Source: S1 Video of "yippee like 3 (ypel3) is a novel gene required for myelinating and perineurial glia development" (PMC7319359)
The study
The authors found a variant in YPEL3 in a child with too little brain myelin and enlarged peripheral nerves. They made zebrafish ypel3 mutants with CRISPR and examined motoneurons and glia in the spinal cord and along motor nerves.

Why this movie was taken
It is the wild-type (WT) reference, to be compared with a mutant movie. A live, anaesthetised larva carries nkx2.2a:GFP (green; ventral p3 domain of the spinal cord and perineurial glia) and sox10:mRFP (red; Schwann cells and oligodendrocyte lineage). Oligodendrocyte precursors (OPCs) that will myelinate carry both and look yellow to orange; they are scored dorsal to the p3 domain. Single panel, lateral view, around somites 8-10; dorsal is up, and motor nerves run down from the cord. Dark yellow arrows mark OPCs; green arrows mark perineurial glia outside the cord. Spinning disk projections of 50 µm stacks, every 25 min, 50 to about 62 h postfertilization (printed clock). Scale bar 20 µm.

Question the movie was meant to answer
In a wild-type larva, how do the number, position and shape of OPCs and of perineurial glia along the motor nerves behave over these 12 hours?

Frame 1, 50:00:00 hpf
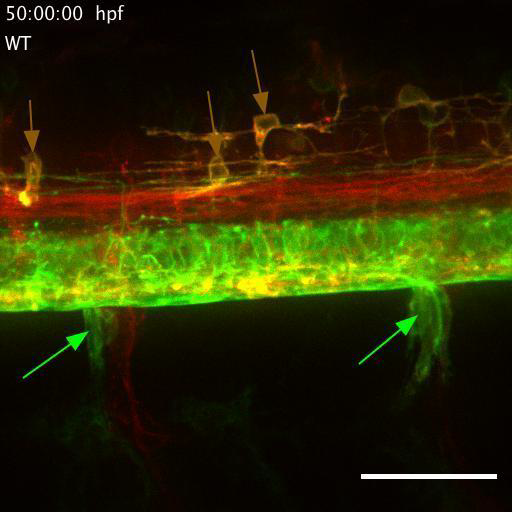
The ventral spinal cord is supplying glia to two places: oligodendrocyte precursors (OPCs) that move dorsally among axons, and perineurial glia that leave along motor nerves. In earlier zebrafish work, Nkx2.2-expressing floor-plate cells produced the perineurial glia, which exit at the motor exit points and wrap the nerve outside the neural-crest-derived Schwann cells. A second cord-derived type, motor exit point glia, expresses both nkx2.2a and sox10 and also leaves at about 50 hpf [PMC7886336], so GFP alone cannot separate the two. OPCs migrate, divide and probe axons with motile processes before some start to myelinate. This wild-type larva sets the baseline for judging whether loss of ypel3 alters either population.

At 50 hpf both programmes are under way. The p3 domain is a dense GFP-positive band of cells, and the double-positive signal along its ventral part could be cells expressing both reporters or overlap in the projection. Dorsal to it, three marked OPCs have already left; one sends long branches along the cord, while the other two are more compact. A fainter, unmarked double-positive cell with fine processes probably belongs to the same lineage. The round body just ventral to it is outlined by GFP but poor in mRFP, so it is more likely a neuron. The mRFP-rich longitudinal band between is probably sox10-expressing neurites or glial membrane.

Below the cord, perineurial glia form GFP-positive sleeves on the proximal part of two nerves. On one, mRFP-positive Schwann cells lie beside the sleeve and reach farther ventrally.

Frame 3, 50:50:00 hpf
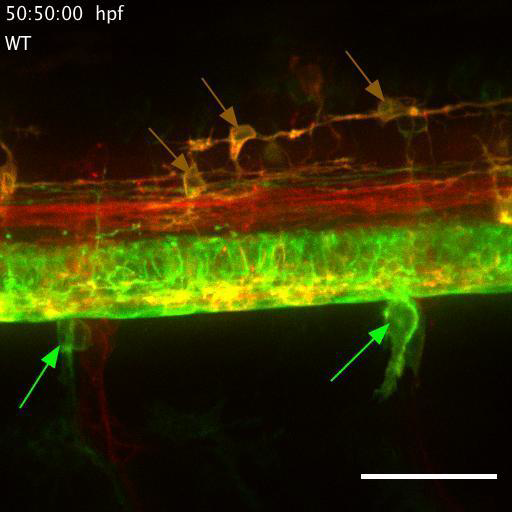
The OPCs are remodelling their processes much faster than they are moving their cell bodies. All the somata shift together, which is larval drift, so I see no clear migration or division. The newly marked dorsal OPC is the faint double-positive cell noted earlier, which supports its lineage assignment; the double-positive cell at the edge of view was carried in, so neither adds to the count.

The dorsal branched OPC and this newly marked cell now appear joined by a nearly continuous, brighter process along the cord, while the arching branch beside the first cell has faded. The more ventral OPC now has short branches reaching down through the mRFP-rich tract. This fits exploratory probing of axons, probably driven by actin turnover, rather than settled sheath formation.

On one nerve, a glial cell in the sleeve rounds up just outside the exit point, with a bright GFP edge, and tapers into a narrow strand with a ragged tip; it makes no ventral advance. Rounding could precede division or come from squeezing through the exit. The other sleeve is little changed.

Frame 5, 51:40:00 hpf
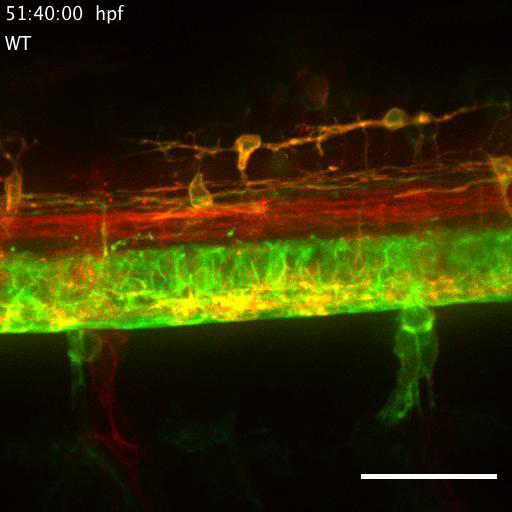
The glia on one nerve go through their clearest change at the motor exit point and extend farther along it. The cell that was rounding gives way by 51:15 to two rounded, similar-sized outlines, one against the cord and one just below, sharing a bright face. By 51:40 one rounded cell sits at the exit above two elongated profiles that share a boundary and end in ragged fingers. This would fit a division outside the cord, or a second cell squeezing out above the first; the reporters outline cells without showing chromosomes, so I cannot choose. The rounded outlines also carry weak mRFP, far less than the OPCs, so a motor exit point glial cell is possible; these are known to divide on the nerve soon after leaving [PMC7886336]. After allowing for drift, the tip has advanced only 2-3 µm. The other sleeve holds its shape.

The OPC count is steady and the somata have moved little. The dorsal branched OPC spreads fine processes several micrometres farther along the cord, while the more ventral one loses its branches through the tract and becomes teardrop-shaped. This selective extension and withdrawal strengthens the case for axon sampling. The third OPC has become compact and round, perhaps before moving or dividing, but it keeps its place.

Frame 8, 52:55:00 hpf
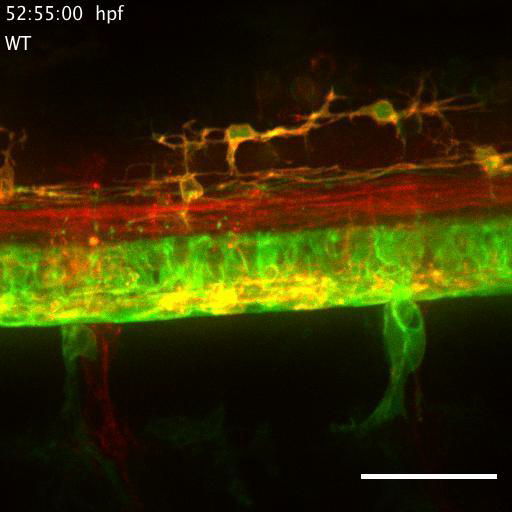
The perineurial glia now elongate along the motor nerve instead of adding cells. At the active exit point the rounded cell becomes an oval lying along the nerve, and the broad pair of profiles below it narrows into a stalk. After allowing for drift, the foot reaches roughly 5 µm farther to one side but only 2-3 µm farther ventrally, mostly after 52:05. Its leading edge is probably following the nerve or a local adhesive path. A large GFP-outlined cell in the p3 domain now stands out above this exit, possibly a candidate to leave, but nothing crosses. The other sleeve is little changed.

The OPC somata again hold their relative places without dividing. The third OPC, round earlier, loses arching branches on one side and grows a bushy arbor on the other, so its rounding did not lead to division here. The more ventral OPC regrows a branch through the mRFP-rich tract, while a long bright process there fades. Such reversals favour continued axon sampling over stable sheaths.

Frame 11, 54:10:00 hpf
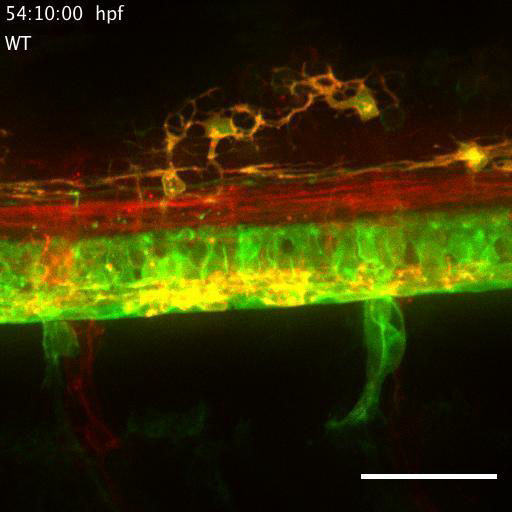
The dorsal OPCs rebuild their arbors without moving or dividing. Drift accounts for most of the shared soma shift, and the cell lost at the edge was carried out of view. The dorsal OPC that had grown a bushy arbor withdraws it, mainly between 53:20 and 54:10, and builds a mesh on its opposite side. Its branched neighbour forms a soma-sized ring and smaller loops, while their thick connecting process thins. These loops probably surround neuronal cell bodies, so my axon-sampling account was too narrow: OPCs here may test somata too. Most enclosed spaces are unlabelled, but from 53:45 a branch of the dorsal OPC arches round a round body faintly outlined by GFP, which supports this. The OPC beside the tract gathers processes along the axons, perhaps an early bias toward axonal contact, but I see no definite sheaths.

At the active exit, the perineurial cell loses its oval outline by 53:20 and flattens into a smoother sleeve. The foot's sideways reach shortens by about 2 µm, so its earlier advance was partly exploratory. No candidate visibly leaves the p3 domain.

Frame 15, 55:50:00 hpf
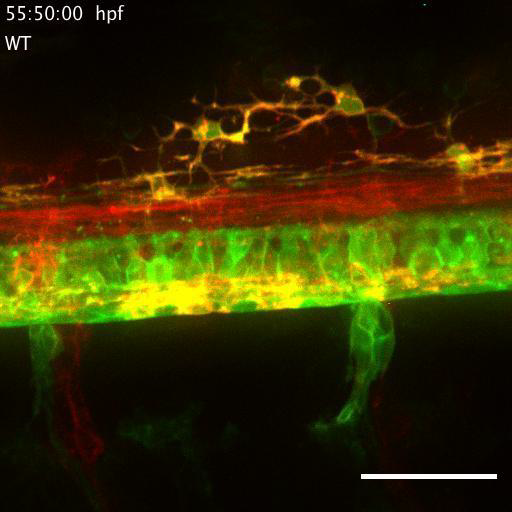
The OPCs treat contacts unequally: most small loops come and go within 25-50 min, but one soma-sized contact is kept and rebuilt while the somata hold their relative places without dividing. The branched OPC's ring thickens on its far side at 54:35 and opens partly at 55:00, yet most of its outline stays around the same space, and by 55:50 a bright elbow-shaped process has nearly closed it again. If the space holds a neuronal body, the OPC is reshaping its hold on that cell, not rejecting it.

The dorsal OPC keeps small loops around a bright swelling on its process and, mostly after 55:25, grows an oblique branch. A straight process again spans the gap to its branched neighbour. On its other side, a branch cups a GFP-outlined, mRFP-poor cell body, probably a neuron, and approaches a branch from the tract-side OPC. Contact-dependent repulsion spaces OPCs in other zebrafish work [PMC8766310], but I see no withdrawal here. Neither tract-side OPC shows clear sheaths.

At the active exit, the perineurial foot narrows without clear net advance. A branching GFP-bright boundary sharpens in the sleeve above, suggesting several apposed cells. The sleeve on the other nerve now grows, its tip reaching about 2 µm farther ventrally. No cell visibly leaves the cord.

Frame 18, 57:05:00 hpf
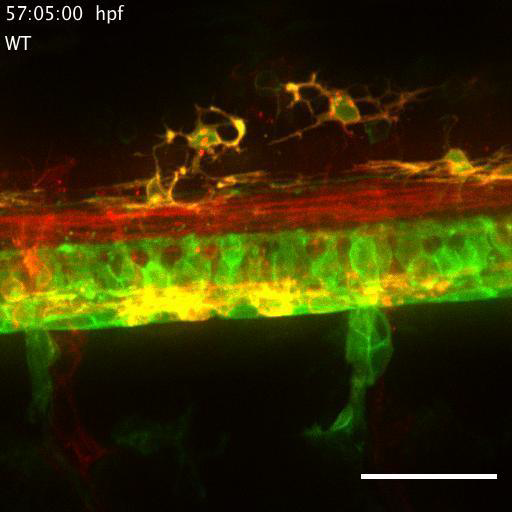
The OPCs break the link between two neighbours and put their membrane into cup-like contacts instead, still without migrating or dividing. The straight process joining the branched and dorsal OPCs breaks up by 56:15. The dorsal OPC's oblique branch then reaches the base of its neighbour's elbow, but withdraws about 4 µm between 56:40 and 57:05, while a new arbor spreads on the opposite side of the cell. This is the first hint here of contact-dependent repulsion, though the projection cannot prove the tips touched.

The branched OPC curls its elbow farther around the soma-sized space it has bordered since 54:10, so this contact outlasts the link to its neighbour. The tract-side OPC below it makes fine loops at 56:40 and a larger one, about 6 µm across, by 57:05, probably around another unlabelled cell body. The other tract-side OPC loses a ventral process and gathers parallel branches along axons, with no definite sheaths.

The active perineurial sleeve keeps its internal boundaries and its stalk thins; with drift allowed for, I see no clear advance or new exit from the cord. The sleeve on the other nerve thickens and fills in more of the nerve below the exit, so the two sleeves remodel at different times.

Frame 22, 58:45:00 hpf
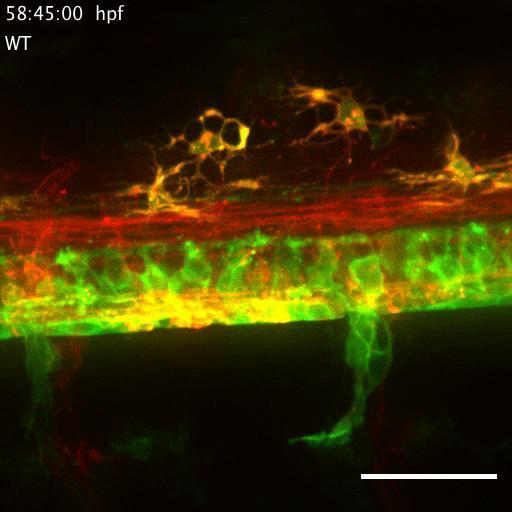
The OPCs now treat contacts differently: some around soma-sized spaces persist, while free-reaching branches are quickly withdrawn. The branched OPC closes its elbow into a complete, thick-sided ring around the space it has held since 54:10, and two thinner rings form beside it, so the soma sits among several enclosed spaces. Adhesion to neuronal bodies probably stabilises them. By contrast, the dorsal OPC sends a roughly 6 µm branch toward the tract by 57:55 and has largely withdrawn it by 58:45. Its lateral branch also seems to meet a new dorsal process from a tract-side OPC at 57:55-58:20, then they separate, modestly strengthening the case for contact repulsion. No marked OPC divides or migrates.

The branched OPC's soma also gathers mRFP-bright, GFP-poor granules, clear by 57:55. They are probably endosomes or lysosomes, where acid dims GFP more than mRFP, and would fit the uptake of membrane from withdrawn processes.

In the p3 domain, a GFP-bright, oblique cell profile with double-positive spots appears at the dorsal edge, perhaps a future OPC. The candidate above the active exit shortens ventrally by about 2 µm, but does not cross. The perineurial foot sharpens into a point reaching about 2 µm farther sideways, without clear ventral advance.

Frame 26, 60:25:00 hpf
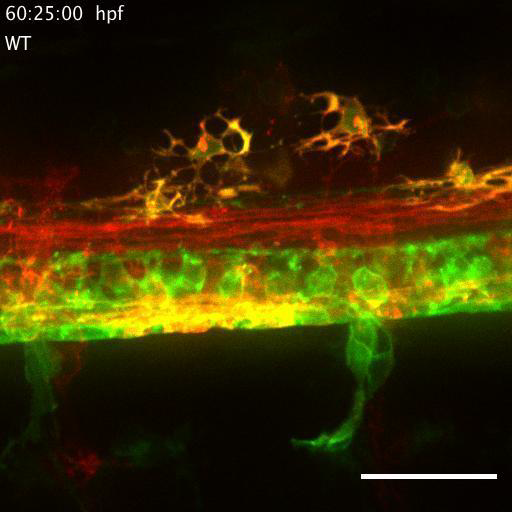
The OPCs are sorting contacts by location: fibres along the axon tract are consolidating, while free branches stay provisional. One tract-side OPC shortens its dorsal process and, from 59:35, gathers thin ventral processes into a brighter, continuous strand along the axons. This could precede ensheathment, but I see no definite sheath. The dorsal OPC extends a branch almost to its branched neighbour at 59:35 and withdraws it by 60:25; a ventral spike also appears at 60:00 and shortens. The branched OPC keeps its thick-sided ring, favouring stable adhesion there, but the large loop near the other tract-side OPC fragments. mRFP-rich granules keep gathering in both dorsal somata. No marked OPC divides or migrates. A dim, processless double-positive patch of cell-body size appears just dorsal to the tract from 60:00; it may be an OPC at another depth, so I do not count it.

In the p3 domain, the cell above the active exit rounds without crossing or dividing. The possible future OPC loses its oblique shape and stays put, weakening that idea. The active perineurial sleeve makes no net advance; the other forks at its tip and extends a slender oblique branch several micrometres long. Beside it, mRFP-positive Schwann membrane gathers into a bright distal clump.

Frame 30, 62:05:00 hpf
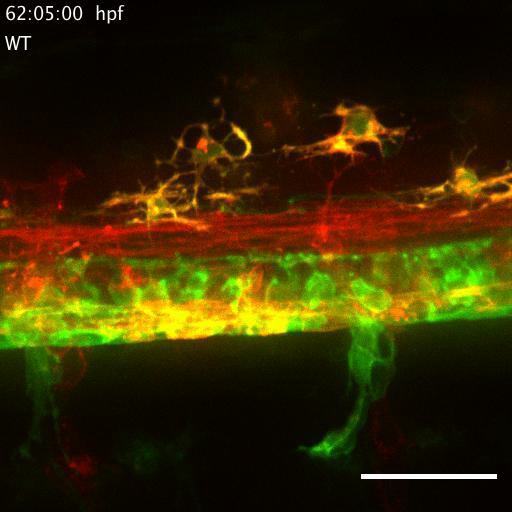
The OPCs are trading contacts around presumed neuronal bodies for reach along or toward the axons, though not uniformly. From 60:50 the dorsal OPC dismantles its arching loops and gathers membrane into a bright ventral base; by 62:05 a longitudinal process approaches its branched neighbour. That neighbour keeps its thick-sided ring, around the same space for about eight hours, but its lower mesh thins to a stalk reaching the tract-side OPC. Processes along the tract persist, possibly nascent wraps, but not definite sheaths. The dim double-positive patch is gone from above the tract by 61:15, while a fainter one lies roughly two OPC-body widths more dorsally at 61:15-61:40. This could be one OPC migrating dorsally at another depth, though separate cells are possible.

An mRFP-positive, GFP-poor forked process strengthens from the tract toward the dorsal OPC, above an mRFP-bright swelling. It may belong to an nkx2.2a-negative OPC, a class reported in zebrafish, or to a sox10-expressing neuron.

The p3 cell above the active exit flattens obliquely without crossing. The perineurial foot shortens sideways by 1-2 µm without ventral advance. The other sleeve's oblique branch pulls back to a bulbous tip, and the Schwann strand beside it thins above its bright clump. Over the 12 hours, marked OPC somata stay in place without visible division, while both glial types chiefly remodel.

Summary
The ventral cord supplies oligodendrocyte precursors (OPCs) to axon tracts and perineurial glia to motor nerves. At 50:00 both populations are already in place. Over 12 hours they mainly reshape.

Four OPCs that can be followed keep their relative positions while their membrane is rebuilt. At 51:40 the dorsal cells have long processes along the cord. From about 54:10 they form loops around soma-sized spaces. Many loops break within an hour, but the branched OPC holds one space from 54:10 to 62:05: the ring opens partly at 55:00, then closes with a thick side. From about 57:55 granules rich in mRFP gather in its soma, and later in the dorsal OPC's, perhaps membrane being recycled. Late on, the tract-side cells gather strands along axons. This fits selective sampling of targets before myelination.

On one nerve, a cell rounds up at the exit point (50:50) and two rounded outlines replace it (51:15), from a division or a second exit. The cells then flatten into a sleeve with internal boundaries (55:50) and a narrow stalk ending in a foot, which shifts mostly sideways. On the other nerve, the sleeve lengthens mainly after 54:10, thickens by 57:05, and sends out an oblique branch (59:35-60:25) that partly withdraws by 62:05.

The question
Partly answered. Four double-positive OPCs persist dorsal to the p3 domain, two near the tract and two more dorsal. A fifth leaves view by drift. I saw no division, death or confirmed arrival, although a dim double-positive patch lies more dorsally at 61:15-61:40 than at 60:00-60:50 and may be an OPC migrating at another depth. Positions hold, while shapes change from extended (51:40) through looped (55:50, 58:45) to partly tract-aligned (62:05), without definite sheaths.

Perineurial glia occupy both visible nerves throughout. On each, the sleeve gains roughly 3-5 µm ventrally; on the better-resolved nerve most of this comes by 52:55, and on the other after 54:10. The first foot also moves several micrometres sideways. Glial number is uncertain because outlines overlap and one cell may have divided or newly exited; weak mRFP leaves room for a motor exit point glial cell. On the stated bar OPC bodies are only 3-4 µm wide and the two nerves under 50 µm apart, smaller than I would expect, so absolute distances may be underestimated while relative changes hold. One small field with drift cannot establish wild-type rates or any mutant difference.

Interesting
1. OPC rings differ in lifetime: most break, while one holds the same space for about eight hours. OPCs may test neuronal bodies and retain some contacts. The rings are certain; their contents are mostly a guess, although dorsal OPC branches cup round bodies that are outlined by GFP and poor in mRFP (53:45-55:50). A neuronal membrane label with faster imaging would test this; ablating an enclosed cell would show whether it maintains the ring.

2. The perineurial foot diverges from the mRFP-positive Schwann strand (58:45, 62:05). It may follow another nerve branch or a matrix path. I am fairly confident of the divergence in projection, but not in depth. Labelling motor axons and viewing the stack in three dimensions would decide; Schwann-cell ablation would test guidance.

3. The p3 domain becomes patchy: nearly continuous GFP at 50:00 gives way gradually to bright cells between GFP-poor gaps, beginning about 54:10 and covering roughly a seventh of its upper part by 58:20. Progenitors may be differentiating and losing reporter expression, or unlabelled cells may be intercalating. The patchiness is clear, its cause uncertain; drift in focus could contribute. Photoconverting p3 cells and labelling all nuclei would separate these.

